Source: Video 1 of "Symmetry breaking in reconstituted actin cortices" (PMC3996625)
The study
The authors build a cell-free system: water-in-oil droplets filled with diluted Xenopus laevis egg cytoplasmic extract and labelled actin. The nucleation-promoting factor ActA (from Listeria monocytogenes), made amphiphilic with a Bodipy linker, is added so that it sits at the water-oil interface, where it activates Arp2/3. They study the actin layer (the "cortex") at the inner face of the droplet. There are no living cells in the movie.

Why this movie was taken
It is a photobleaching (FRAP) experiment on the cortex of a droplet kept at 30°C. A small cortical region (about 1.5 × 1.5 µm in the methods) is bleached with a strong laser pulse. Magenta is rhodamine-labelled actin, both monomers and filaments; ActA is not shown. Laser scanning confocal, single z-plane. Lower panel: whole droplet, field 132 µm wide; upper panel: zoom near the bleached region. The clock gives seconds relative to bleaching, from -60 to 150 s. The length of the scale bar is not stated.

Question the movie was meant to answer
What happens to the actin signal in the bleached part of the cortex over time, compared with the rest of the cortex?

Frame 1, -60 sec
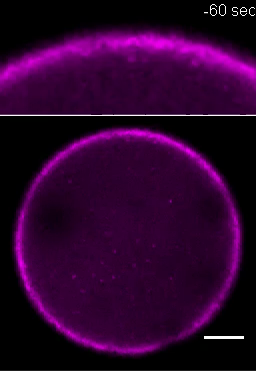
The droplet is a cell-free mimic of a cell's cortex: egg extract supplies actin, Arp2/3 and the factors that control filament assembly and disassembly, while amphiphilic ActA at the water-oil interface confines nucleation to the edge. There, ActA activates Arp2/3, which in other systems branches new filaments off existing ones. Monomers from the interior should feed this growth, while cofilin and other disassembly factors in the extract probably return subunits to the pool.

A cortex has already formed one minute before bleaching: rhodamine-actin is concentrated in a continuous shell around a droplet roughly 115 µm across, a few micrometres thick as imaged. The interior holds a dimmer, diffuse pool, probably largely monomers and short filaments, with scattered puncta that may be small actin aggregates or filament clusters. The shell is slightly grainy, with a ragged inner edge and small patches just beneath it, so network density probably varies locally.

One frame cannot show whether this shell is static or constantly replaced, since both would look the same. Bleaching will mark a small patch of its actin. A stable network would keep the dark mark; turnover would replace it with fluorescent subunits, and lateral flow or spreading would move or blur it.

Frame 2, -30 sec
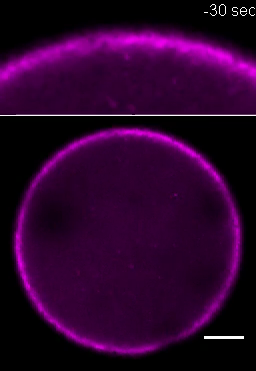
The cortex holds steady in the last half-minute before bleaching: rhodamine-actin stays concentrated in a continuous shell of about the same thickness and brightness, and the droplet keeps its size and outline. Net actin assembly and disassembly at the ActA-bearing interface therefore roughly balance on this timescale. That balance fits both rapid turnover at steady state and a nearly inert network, so this interval serves as the baseline for the bleach.

The interior is less fixed. Several of the brighter actin puncta can be recognised again, shifted by about 1–4 µm, while many others are gone from the plane, and the small patches just under the cortex differ, with a few faint clusters now lying deeper. These bodies are probably small filament clusters drifting slowly through the extract and in and out of the optical plane, though some could have assembled or dissolved. The cortex's fine grain also differs, but noise in a single plane could account for that, so it is not evidence of filament replacement.

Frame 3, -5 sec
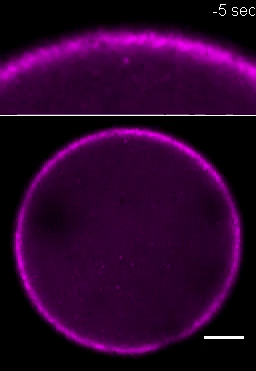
The cortex is still in balance five seconds before the bleach: the rhodamine-actin shell keeps its thickness, brightness and outline, so net assembly and disassembly at the interface remain matched. The signal shows no obvious loss to repeated imaging, so a sharp local drop after the pulse can be attributed to bleaching. The dimmer stretch of shell on the side near the scale bar also persists. It may carry less actin, perhaps because ActA or nucleation is locally weaker, although shadowing could look similar.

In the interior, the puncta have rearranged again, and the faint clusters seen deeper beneath the cortex are gone from the plane. One compact punctum now lies just under the shell, close to where a patch sat before; it could be the same body moved slightly inward or a new arrival. This mobility shows that the extract interior is fluid, but says nothing yet about subunit exchange within the cortex.

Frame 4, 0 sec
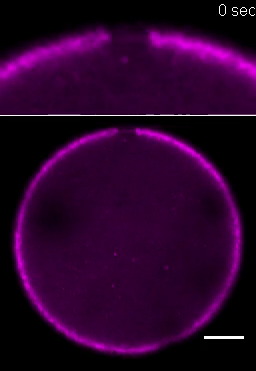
The cortex now carries an optical mark: the pulse has destroyed rhodamine fluorescence across the full thickness of one stretch of shell, cutting it to about 30% of its earlier signal, almost as dim as the interior. The actin network there is presumably still in place, since bleaching silences the dye rather than removing filaments, and the droplet outline is unbroken. By the stated field width the gap spans roughly 9–10 µm of cortex, wider than the 1.5 µm region in the methods.

The gap's edges are abrupt, so labelled filaments have not visibly slid or mixed sideways within this first frame. The flanks have lost some 15% of their signal for a few micrometres beyond the edges, probably to the fringe of the laser beam. A faint thin band remains along the interface; it could be incompletely bleached actin or the first newly added subunits. The bleach also reached inward: the actin just beneath the gap is clearly darkened, and the diffuse pool is dimmed by roughly 15–20% to about 10 µm deep, fading to normal beyond. The punctum there persists, slightly dimmer. Unbleached actin from deeper in the droplet is therefore close enough to diffuse in and supply the dark network.

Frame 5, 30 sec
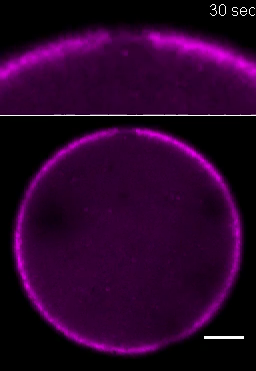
The bleached cortex has begun to regain rhodamine-actin, so this shell is exchanging subunits rather than being inert. The band across the gap rises from about 30% to about 41% of its pre-bleach signal, so most of the actin is not replaced within 30 s.

Signal returns by nearly the same amount along the whole gap, in its middle as much as at its margins, and the flank edges stay where they were. That pattern favours new actin supplied from the interior over sideways sliding of labelled network. The diffuse pool 8–10 µm beneath the gap, darkened by the pulse, is already close to normal, as expected if soluble actin mixes back by diffusion well within 30 s. Slower recovery of the cortex is therefore unlikely to be set by how fast monomers arrive there, and more likely by how fast the network gives up and takes in subunits. The returning signal lies in the layer at the interface, where ActA should drive Arp2/3 nucleation. Brightness elsewhere in the cortex is essentially unchanged, so replacement is probably matched by disassembly.

The punctum beneath the gap lies a micrometre or two closer to the interface, a shift no different from that of several puncta deeper in the droplet.

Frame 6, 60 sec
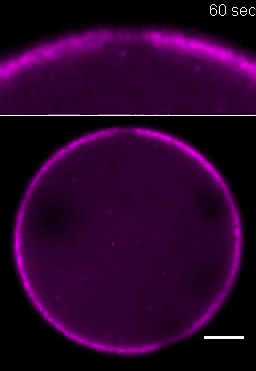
The bleached stretch keeps replacing its actin: between 30 and 60 s the band across the gap brightens enough to rejoin the two flanks as a continuous, though clearly dimmer, layer. It now has about half its pre-bleach signal, which means that a little under a third of what the pulse removed has returned. The signal rises across the middle of the gap as well as at its margins, and the flank edges have not closed in, so subunits supplied from the interior remain a better explanation than sideways sliding of labelled network.

The new signal has nearly the same depth profile as the cortex that was bleached, peaking just under 2 µm inside the outer edge and about as thick. Fluorescent actin is therefore entering the layer throughout its depth, as far as a layer about 3.5 µm thick can be resolved. That argues against a purely outer band pushing older, dark network inward, although assembly by ActA-activated Arp2/3 at the interface could still be combined with growth and exchange on filaments deeper in. The rest of the cortex is unchanged, so assembly and loss probably still balance.

A second punctum also lingers beneath an unbleached flank, so slow movement near the cortex is not specific to bleached network.

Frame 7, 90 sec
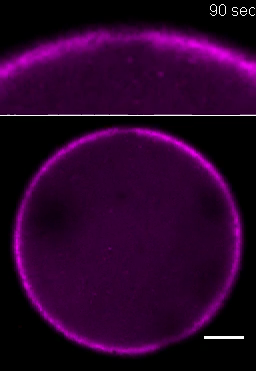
The bleached cortex continues to exchange dark subunits for fluorescent ones, but more slowly: by 90 s the rhodamine-actin band across the gap has risen only from about 49% to 53% of its pre-bleach signal. It blends more smoothly into its flanks yet remains clearly dimmer than they are. The gain is spread through the depth of the layer, with its peak where the cortex's peak was before bleaching, so no inward movement of new network and no inner lag can be resolved.

Part of the smoother join comes from the brighter flank beside the gap, which is slightly dimmer near its edge than before. Limited sideways mixing of labelled and bleached actin could do this, as could local fluctuation in network density or focus. The distant cortex is steady, so assembly and disassembly still appear balanced overall.

The punctum beneath the gap now appears shifted inward and sideways by about 2 µm, and the one beneath the flank is no longer in its place, so neither is firmly fixed to the network.

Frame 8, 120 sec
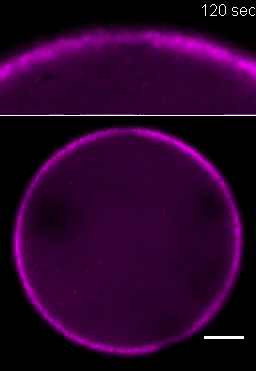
The bleached cortex is still replacing its actin, but the gain is now small. From 90 to 120 s the rhodamine-actin band across the gap becomes slightly fuller and more even, reaching about 56% of its pre-bleach signal, while remaining dimmer than its flanks. About three-quarters of the recovery so far came in the first minute. Slowing is expected if subunits are lost from the network at a steady rate, because ever less dark actin remains to be replaced. Here, though, recovery is levelling off with only about two-fifths of the lost signal returned, which suggests that a sizeable part of the network exchanges much more slowly or hardly at all on this timescale.

The flank on the dimmer side still meets the gap across the same narrow boundary, about 2 µm wide and within a few tenths of a micrometre of where the pulse left it. Two minutes of sideways flow or extensive mixing should have moved or blurred it, so local exchange with the interior pool dominates here.

The puncta beneath the gap have been replaced by fainter ones, consistent with a mobile interior. The distant cortex is nearly unchanged.

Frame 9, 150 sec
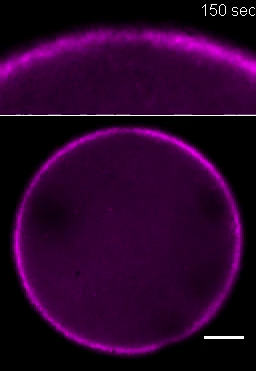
The cortex ends the movie with its bleached actin only partly replaced. From 120 to 150 s the rhodamine-actin band across the gap does not brighten measurably; it stays at about 55% of its pre-bleach signal, so roughly two-fifths of what the pulse removed has come back. The part that recovers does so with a half-time of about 40 s. The remainder probably belongs to filaments that exchange slowly or are stably held in the network, although photodamage from the strong pulse could also lock some of them in place, and the movie is too short to show a slow later phase. The network fills evenly through its depth, with no sign that the inner side is catching up with the interface.

The step on the brighter flank has softened into a taper, because the flank lost a few per cent near the gap. Limited sideways mixing or a local thinning could explain that. The opposite boundary has kept its place and width and the dim stretch has not moved, which argues against bulk sideways flow.

The distant cortex has changed by only about 5% since before the bleach, consistent with a steady state in which subunit loss is matched by assembly, probably driven by ActA and Arp2/3. The puncta have rearranged again, so the interior remains mobile.

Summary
The droplet rebuilds the edge of a cell without the cell. ActA held at the water-oil interface should activate Arp2/3 and confine branched actin assembly there, while the extract supplies monomers and, probably, disassembly factors; in other cell extracts cofilin, coronin and AIP1 together take apart Listeria actin tails [PMC10638096]. From -60 to -5 s, the rhodamine-actin cortex kept its thickness and brightness, so net assembly and loss were matched. The pulse at 0 s darkened about 9–10 µm of cortex to about 30% of its signal and dimmed the pool beneath it. The pool 8–10 µm deep was nearly normal by 30 s, whereas the cortex rose more slowly, to about 41% at 30 s, 49% at 60 s and 53% at 90 s, then levelled off near 55% at 120–150 s. The gap filled evenly along its length and through its depth, and stayed in place, so exchange with the interior pool probably dominates over sideways flow. The distant cortex stayed within about 5%, so its constancy most likely hides replacement of part of its actin.

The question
The bleached cortex loses about 70% of its actin signal at 0 s, then regains roughly two-fifths of that loss within 150 s, while the rest of the cortex hardly changes. The recovering part returns with a half-time of about 40 s, most of it in the first minute. The -5 and 0 s frames show the loss, 30 and 60 s the main rise, and 120–150 s the plateau. The movie clearly shows that part of the cortical actin turns over within a minute or so, and that a large part does not within 150 s. It is one droplet with five time points after the bleach, so the half-time and the slow fraction are estimates. Actin alone does not show which proteins drive exchange or exclude limited lateral mixing.

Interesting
1. Recovery levels off with the cortex at just over half its former signal, although mobile actin beneath it mixes back within 30 s. The shell may hold a fast-exchanging and a slow population. The plateau is clear to 150 s; its cause is not, since photodamage or a slow second phase could look the same. Longer recordings, weaker pulses and photoactivation instead of bleaching would test it.

2. A dim cortical stretch roughly opposite the bleached site keeps the same low signal, about half that of neighbouring cortex, throughout. If its actin turns over, something must maintain the difference, perhaps less ActA. A dark interior zone beside it makes some shadowing likely, but the cortex there is dimmed more than the interior beneath it, unlike at other dark zones, so a thinner layer is plausible. Labelled ActA, z-stacks and FRAP there would separate these.

3. Interior puncta become scarcer, from about 22 detectable at -60 s to 3–5 at 120–150 s. Actin clusters may dissolve or settle, although the count fluctuates between frames, a single plane samples them poorly and video compression affects such faint spots. My confidence is low; volume tracking, with a filament-stabilising drug as comparison, would help.

